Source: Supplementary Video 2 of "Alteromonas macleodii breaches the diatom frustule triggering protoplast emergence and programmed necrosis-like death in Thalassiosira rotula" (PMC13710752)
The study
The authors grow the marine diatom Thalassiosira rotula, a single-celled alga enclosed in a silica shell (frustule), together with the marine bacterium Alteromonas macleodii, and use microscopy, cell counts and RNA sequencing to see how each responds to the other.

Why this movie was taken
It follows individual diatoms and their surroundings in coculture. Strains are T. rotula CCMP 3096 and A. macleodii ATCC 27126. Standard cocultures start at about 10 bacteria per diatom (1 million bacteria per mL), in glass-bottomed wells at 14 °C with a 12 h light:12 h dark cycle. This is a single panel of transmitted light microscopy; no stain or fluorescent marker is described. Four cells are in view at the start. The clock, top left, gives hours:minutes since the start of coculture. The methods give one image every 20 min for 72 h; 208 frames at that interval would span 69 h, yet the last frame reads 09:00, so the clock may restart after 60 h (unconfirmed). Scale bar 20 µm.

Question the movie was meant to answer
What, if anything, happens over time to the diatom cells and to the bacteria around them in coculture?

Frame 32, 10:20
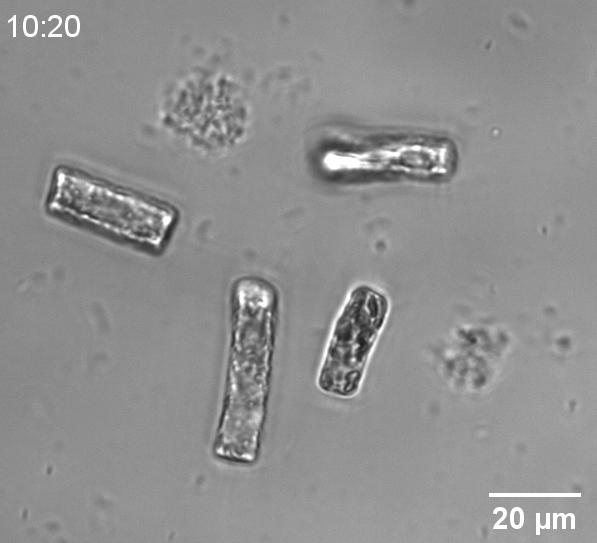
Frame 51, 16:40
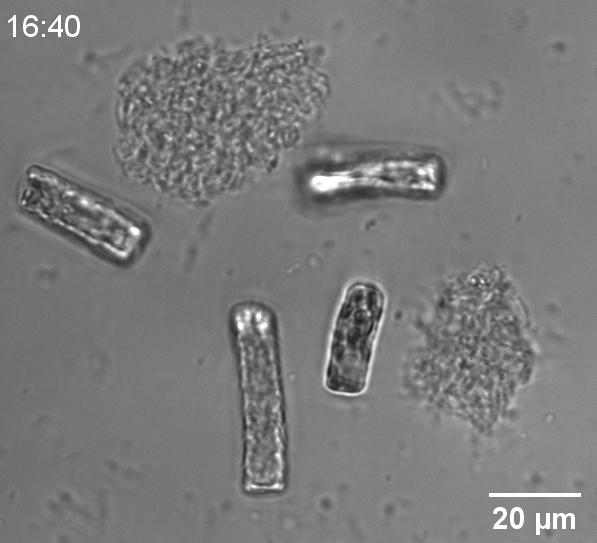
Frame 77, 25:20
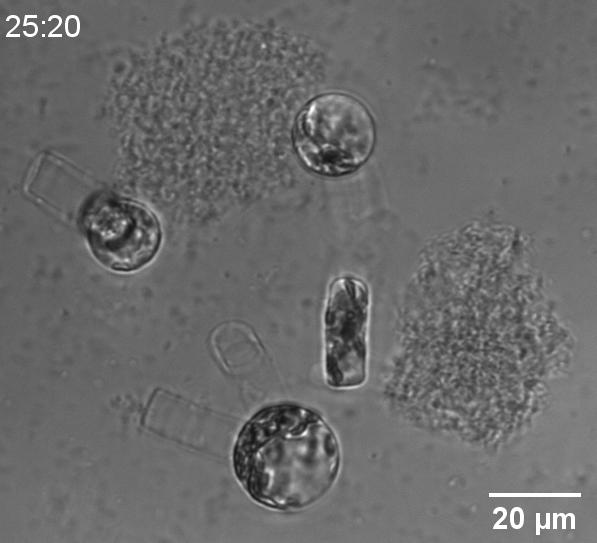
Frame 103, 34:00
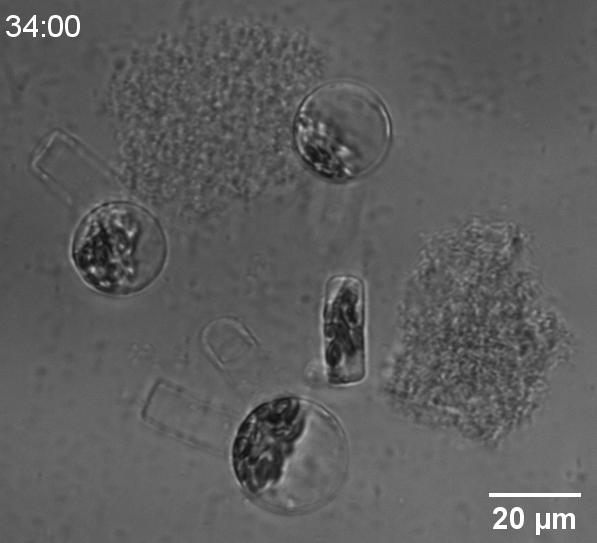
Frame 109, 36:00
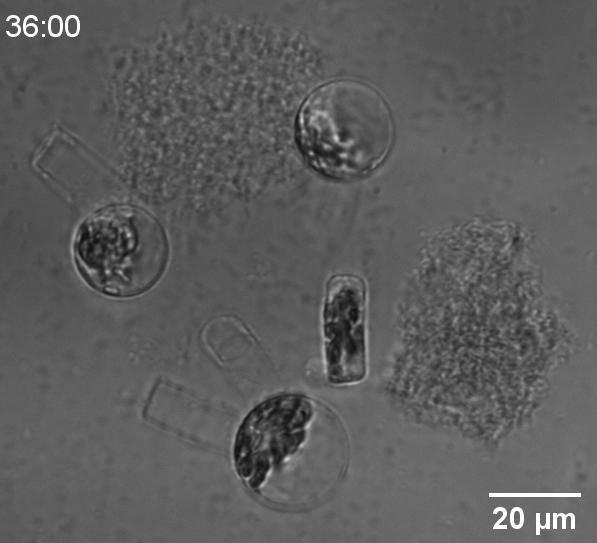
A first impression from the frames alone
Three of four diatoms leave their frustules within about six hours and become spheres twice the shell width. Seen: after roughly 20 h with whole shells, three separate cells open between about 20:20 and 26:20. They leave empty half-shells, round up with smooth margins and keep swelling to about 21-25 µm, while the shells were about 10-11 µm wide. Established: centric diatoms escape shell-imposed size reduction through auxospores, and osmotic or enzymatic damage can also free protoplasts. Inference: the shared timing in non-touching cells suggests a common trigger (diffusible bacterial product, nutrient depletion or light phase) acting on competent cells. The background does not predict loss of the frustule, and the spheres persist for about 45 h instead of bursting.

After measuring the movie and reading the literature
Diatoms abandon their shells and swell into spheres
About 20 hours after meeting a marine bacterium, three of the four diatoms in view slip out of their glass shells and swell into naked balls roughly twice as wide as the shell, which is the result this paper was written to report.

No bacterium-free movie is supplied, so these pixels show what happens but not why; cause rests on the paper's counts.

Three of four diatoms in this movie leave their silica shells. The top cell bends by about 20:20-20:40 and bulges by 21:20; the long cell folds near its middle at 21:40 and balloons from the fold; the left cell bulges from about 21:00 and is free by about 26:00. Empty half-shells stay behind. After correction for a fitting bias measured on a synthetic rim, the spheres end at 21 um (left), 24 um (long) and 24 um (top), about 2.0-2.3 times the two shell widths that could be measured. 'Keep swelling' holds fully only for the top cell: the left levels off and the long one shrinks slightly. The fourth cell stays in its shell.

In Supplementary Video 1 four of four cells do the same, making seven of eight. They start between about 17:00 and 30 h, so the six-hour window here is not general. Persistence is not general either: none of three spheres lyses here, but three of four lyse there, one by 37:00 and two by 53:00. Video 3 shows spheres beside empty shells.

The paper was written about this. Title, abstract and the legends of Figs 1 and 2 describe emergence induced by A. macleodii: 99.3% of cells at 72 h against 3% untreated, over half by 20 h, rising with dose. This movie's caption says three cells change. The main figure images could not be opened.

The first reader's interpretation is partly right. A bacterial trigger is supported by the paper. A freely diffusible product acting alone is contradicted by membrane separation, and medium carryover or depletion by medium-only and young untreated cultures. Light phase was not tested. The auxospore idea is reasonable: ammonium-induced oogonia of T. pseudonana also bend and swell at the shell junction. The authors began there and rejected it, since sexual markers were unchanged or lower and no sphere rebuilt a shell.

The mechanics remain untested. Swelling by water entry is my inference; programmed necrosis is the authors'. Other bacteria and old cultures also yield protoplasts, so the safest description is a general stress response of T. rotula strongly induced by this bacterium. Real, repeated, and already the main published result: low score.

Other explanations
(1) Auxospores or oogonia. For: T. pseudonana oogonia bend and swell at the thecal junction, and auxospores are spheres with contents on one side, a close visual match. Against: sexual markers unchanged or down; protoplasts never rebuilt shells; 3 of 4 spheres in Video 1 lyse. About 0.05. (2) A diffusible bacterial product acting alone. For: separate cells respond within hours. Against: no effect across a membrane; a short-lived or adsorbed product is not excluded. About 0.1. (3) Medium carryover, nutrient depletion or age. Against: 9.5% and 2.9% with medium, no untreated protoplasts plotted before day 8. About 0.03 as main cause. (4) Light phase as timer. For: 3 cells within about 6 h. Against: Video 1 emergence spreads from about 17:00 to after 30 h. Not tested; about 0.1 as a modulator. (5) Osmotic swelling after the shell parts. For: smooth spheres, clear space, enlargement beyond shell width. Against as continued inflow: left levels off and long shrinks slightly. No turgor or membrane-integrity measurement was found in the passages read; compatible with the best explanation as its physical step. (6) Phototoxicity. Unimaged-well counts with and without bacteria argue against it; not tested on the stage in any supplied movie. About 0.03.

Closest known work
Nearest: PMC13710752 (source, opened): same strains, same event, with counts and controls; nothing beyond approximate sphere sizes is left as new. PMC5501676 (opened in passages): ammonium-induced oogonia and auxospores in T. pseudonana, T. weissflogii and C. cryptica; same bending, junction swelling and one-sided contents; differs in trigger and sexual interpretation. PMC10653928 (opened in passages): Alteromonas attaches to and breaks down T. pseudonana, protease-linked; no protoplast emergence in the passages read. PMC13059764, PMC4763246 and PMC9581435 were seen only as search results, not opened.

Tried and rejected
A Hough circle fit gave no output; a fit with bad centres locked onto chloroplasts. The a check fit was kept, corrected for the 0.9 um bias found with a synthetic rim. My earlier count of two lysed spheres in Video 1 was wrong: it is three. My earlier statement that the top sphere swells for about 30 h was short: it enlarges to the end. A six-hour window as a general external timer was rejected, because Video 1 spreads over more than 10 h. Video 1 fits gave roughly 17-25 um, used only as a rough range. Contraction of the fourth cell's contents was not established.

